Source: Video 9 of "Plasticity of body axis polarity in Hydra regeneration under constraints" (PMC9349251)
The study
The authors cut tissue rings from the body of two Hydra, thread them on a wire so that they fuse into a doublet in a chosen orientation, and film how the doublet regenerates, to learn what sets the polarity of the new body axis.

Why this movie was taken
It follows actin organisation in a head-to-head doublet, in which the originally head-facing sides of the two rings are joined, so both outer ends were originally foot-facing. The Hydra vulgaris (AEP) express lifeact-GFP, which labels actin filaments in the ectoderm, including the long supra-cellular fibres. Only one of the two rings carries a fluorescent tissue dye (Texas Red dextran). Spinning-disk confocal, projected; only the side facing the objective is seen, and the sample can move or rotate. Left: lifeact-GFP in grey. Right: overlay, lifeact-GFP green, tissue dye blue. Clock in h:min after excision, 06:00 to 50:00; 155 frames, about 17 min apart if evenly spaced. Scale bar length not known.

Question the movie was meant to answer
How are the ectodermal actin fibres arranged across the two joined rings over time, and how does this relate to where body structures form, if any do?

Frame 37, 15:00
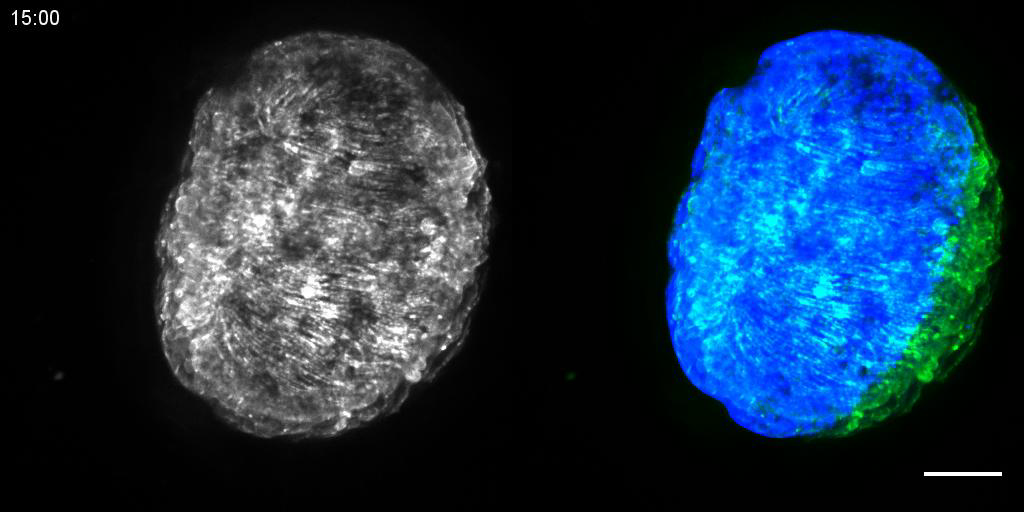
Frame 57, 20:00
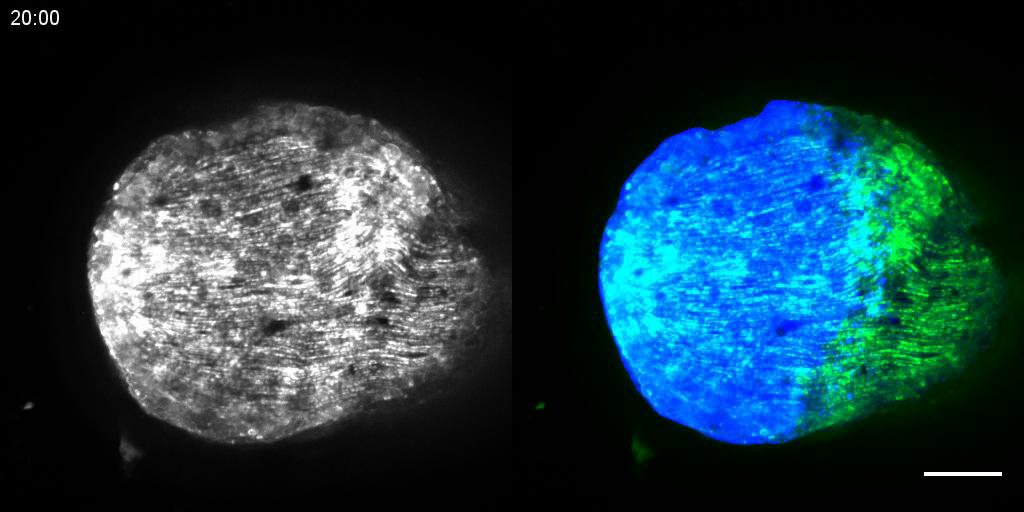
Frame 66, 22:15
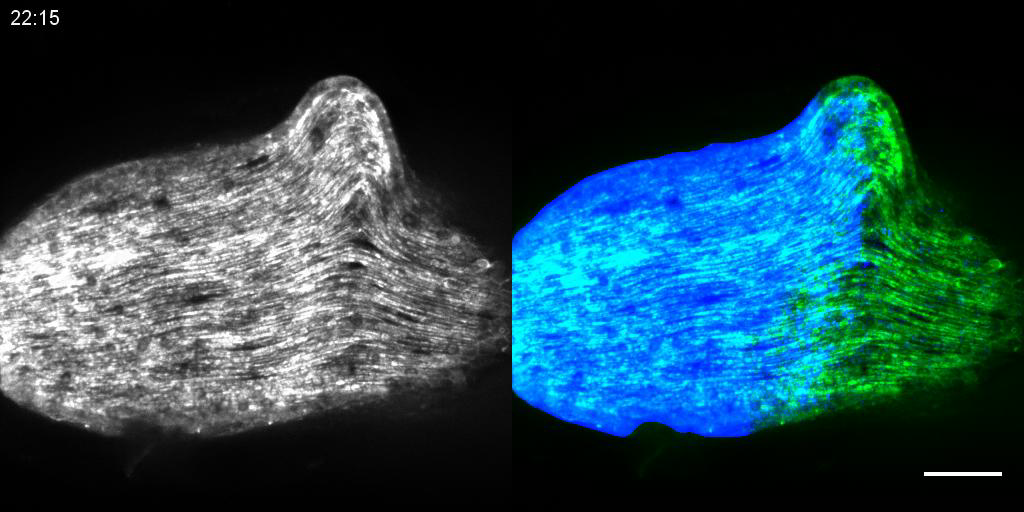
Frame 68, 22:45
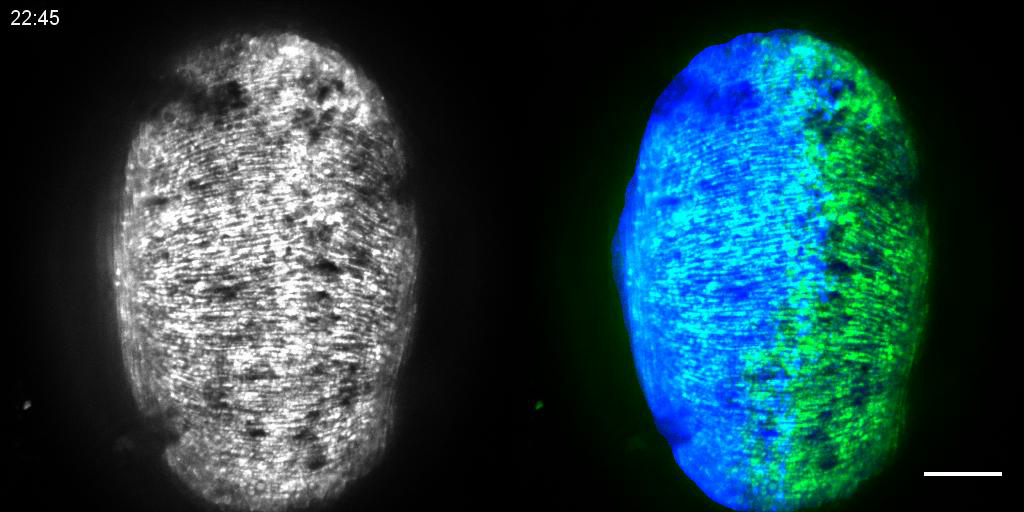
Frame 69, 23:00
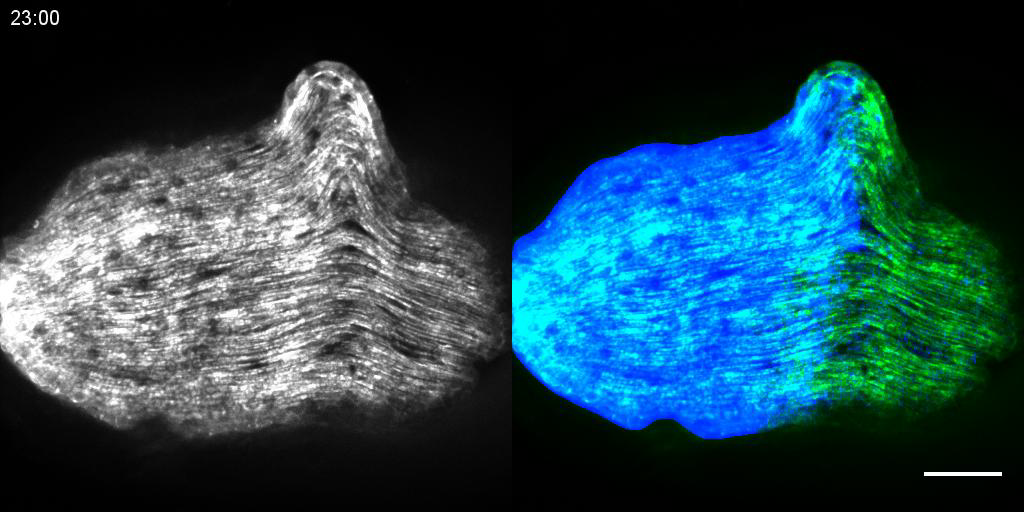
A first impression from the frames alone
The future head site first appears off-centre, mainly in one ring's head-facing rim. Seen: from about 16:30, and clearly at 18:00-20:15, a disordered lifeact-rich patch lies mostly in undyed tissue next to the dye border. At 21:15-22:15 the line where fibres kink toward the dome also lies slightly on the undyed side, and only later is the outgrowth clearly shared by both rings. Known: both joined rims were head-facing, so both should be competent to form a head. Inference: one ring may start the head and recruit the other, or an existing local defect may choose the place. A simple story of equal memories meeting at the seam does not predict this asymmetry. Caveat: the tissue was rolling and only one face is seen.

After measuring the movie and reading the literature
Future head patch straddles the ring join
In the one head-to-head Hydra doublet filmed for actin that grew a middle head, the bright actin patch that precedes the head looks as if it belongs to one ring, but with the dye overlay removed the brightening is found on both sides of the join.

Three things count against a firm answer. The tests that would settle who starts the head (a Wnt3 reporter, dye swaps, several doublets seen from several sides) cannot be run on one projected movie. The dye is clipped in the display, and the side that looks stronger flips with the threshold: undyed stronger in 1 of 18 frames at threshold 90 but in 10 of 18 at 190. And the dome cap is mostly undyed in all 6 frames where its tip could be found between frames 61 and 67.

What is seen is this. A lifeact-rich, disordered patch lies beside the join from about 16:30, and the outgrowth rises there. The first reader placed it mainly in the undyed ring. In the overlay it looks so, because lifeact in undyed tissue is pure green while lifeact in dyed tissue turns cyan over clipped blue. Measured in the grey panel, both sides of the border are at least 10% brighter than seam rows away from the patch in 15, 16, 18 and 17 of 18 usable frames, for four dye thresholds. The patch centre leans undyed by up to 17 px (about 23 um) at frames 43-50 and dyed by 3-13 px in the 10 usable frames from 52 to 62. Injected patches 25 px off the border were recovered on the correct side, so a clearly one-ring patch would have been found; a bias under about 10 px would not. The kink line leans 8 px undyed, within border uncertainty.

So the patch is shared across the join, and a small bias of either sign remains open. This agrees with the paper: middle heads form at the fusion interface with labels split across them, and a +1 defect forms de novo at the protrusion tip. Figure 5D shows this doublet at 24 h with both colours in the outgrowth. The kink resembles the ectodermal rearrangement at a Hydra bud base (PMC5576072).

The cause is untested. One ring recruiting the other has no direct support. A seam irregularity choosing the place is possible: the seam was disordered early, and a transient wire at the join raised interface heads from 96 of 145 to 24 of 28 in the paper. But the seam rolls out of view before the patch appears.

No other opened movie tests this. Movie 1 lacks actin and gives no stable side; Movies 2 and 8 are edge-head doublets. All of this is one animal. What is left as new is small: a measurement consistent with the published account.

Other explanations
1. One ring starts the head and recruits the other. For: early undyed lean, undyed dome cap (6 of 6 frames where the tip was found), undyed side stronger in 10 of 18 frames at threshold 190. Against: dyed side also brightened in nearly all frames; 1 of 18 at threshold 90. Needed tests (Wnt3 reporter, dye swap, several doublets) cannot be run. About 8%.

2. A local seam defect chooses the place. For: disordered actin and dark gaps at the seam at frames 1-18; a transient wire at the join raised the share with an interface head from 66% (96/145) to 86% (24/28) in the paper (Figure S4). Against: the seam rolls out of view around frames 36-41, so the gap cannot be followed to the patch. About 20%; compatible with the leading explanation.

3. Focus, contraction or thickness makes the patch bright. For: limb position, rolling. Against: it persists through shape changes and becomes the dome. Under 10%.

4. The dye border is not the ectodermal border (deeper-layer dye, cell mixing). For: ragged, interdigitated border; clipping. It could reverse the sign of any small offset. Not excluded.

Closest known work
PMC9349251 (source, opened) is nearest: same animal, de novo defect and protrusion at the join, two-colour middle heads. Left over here: only a measurement that the early patch spans the join, which agrees with the paper.

PMC5576072 (Hydra bud evagination, opened in passages): ectodermal muscle processes reorient from bud stage 3 with a triangular area at the bud base, like the kink here; differs in being a bud, not a graft seam.

PMC8872179 (folded Hydra strips, opened in passages): head-facing tissue goes to the oral end, aster-like defect at the mouth; differs in joining opposite polarities within one strip.

PMC11925399 (strain focusing, opened for doublet and fusion terms): no matching doublet experiment in the passages returned.

PMC11740953 (compression, not opened, abstract only): new defects accompany extra heads.

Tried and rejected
- First segmentation crashed where undyed tissue is not visible (frames 41-42).
- Patch finder left the patch at frames 51, 55, 63, 66 and some later frames; not used. Frame 59 kept.
- Dome-tip finder picked the body shoulder at frames 57-60 and 62; not used.
- Movie 1 bump finder: green share 0.19-0.81 with no stable side; distances distorted at the silhouette edge.
- Deciding which side is stronger: abandoned, because the answer flips with dye threshold.
- Linking the early seam gap to the patch: not possible, the seam rolls out of view.
- Not runnable here: Wnt3, dye swap, 3D views, more doublets.

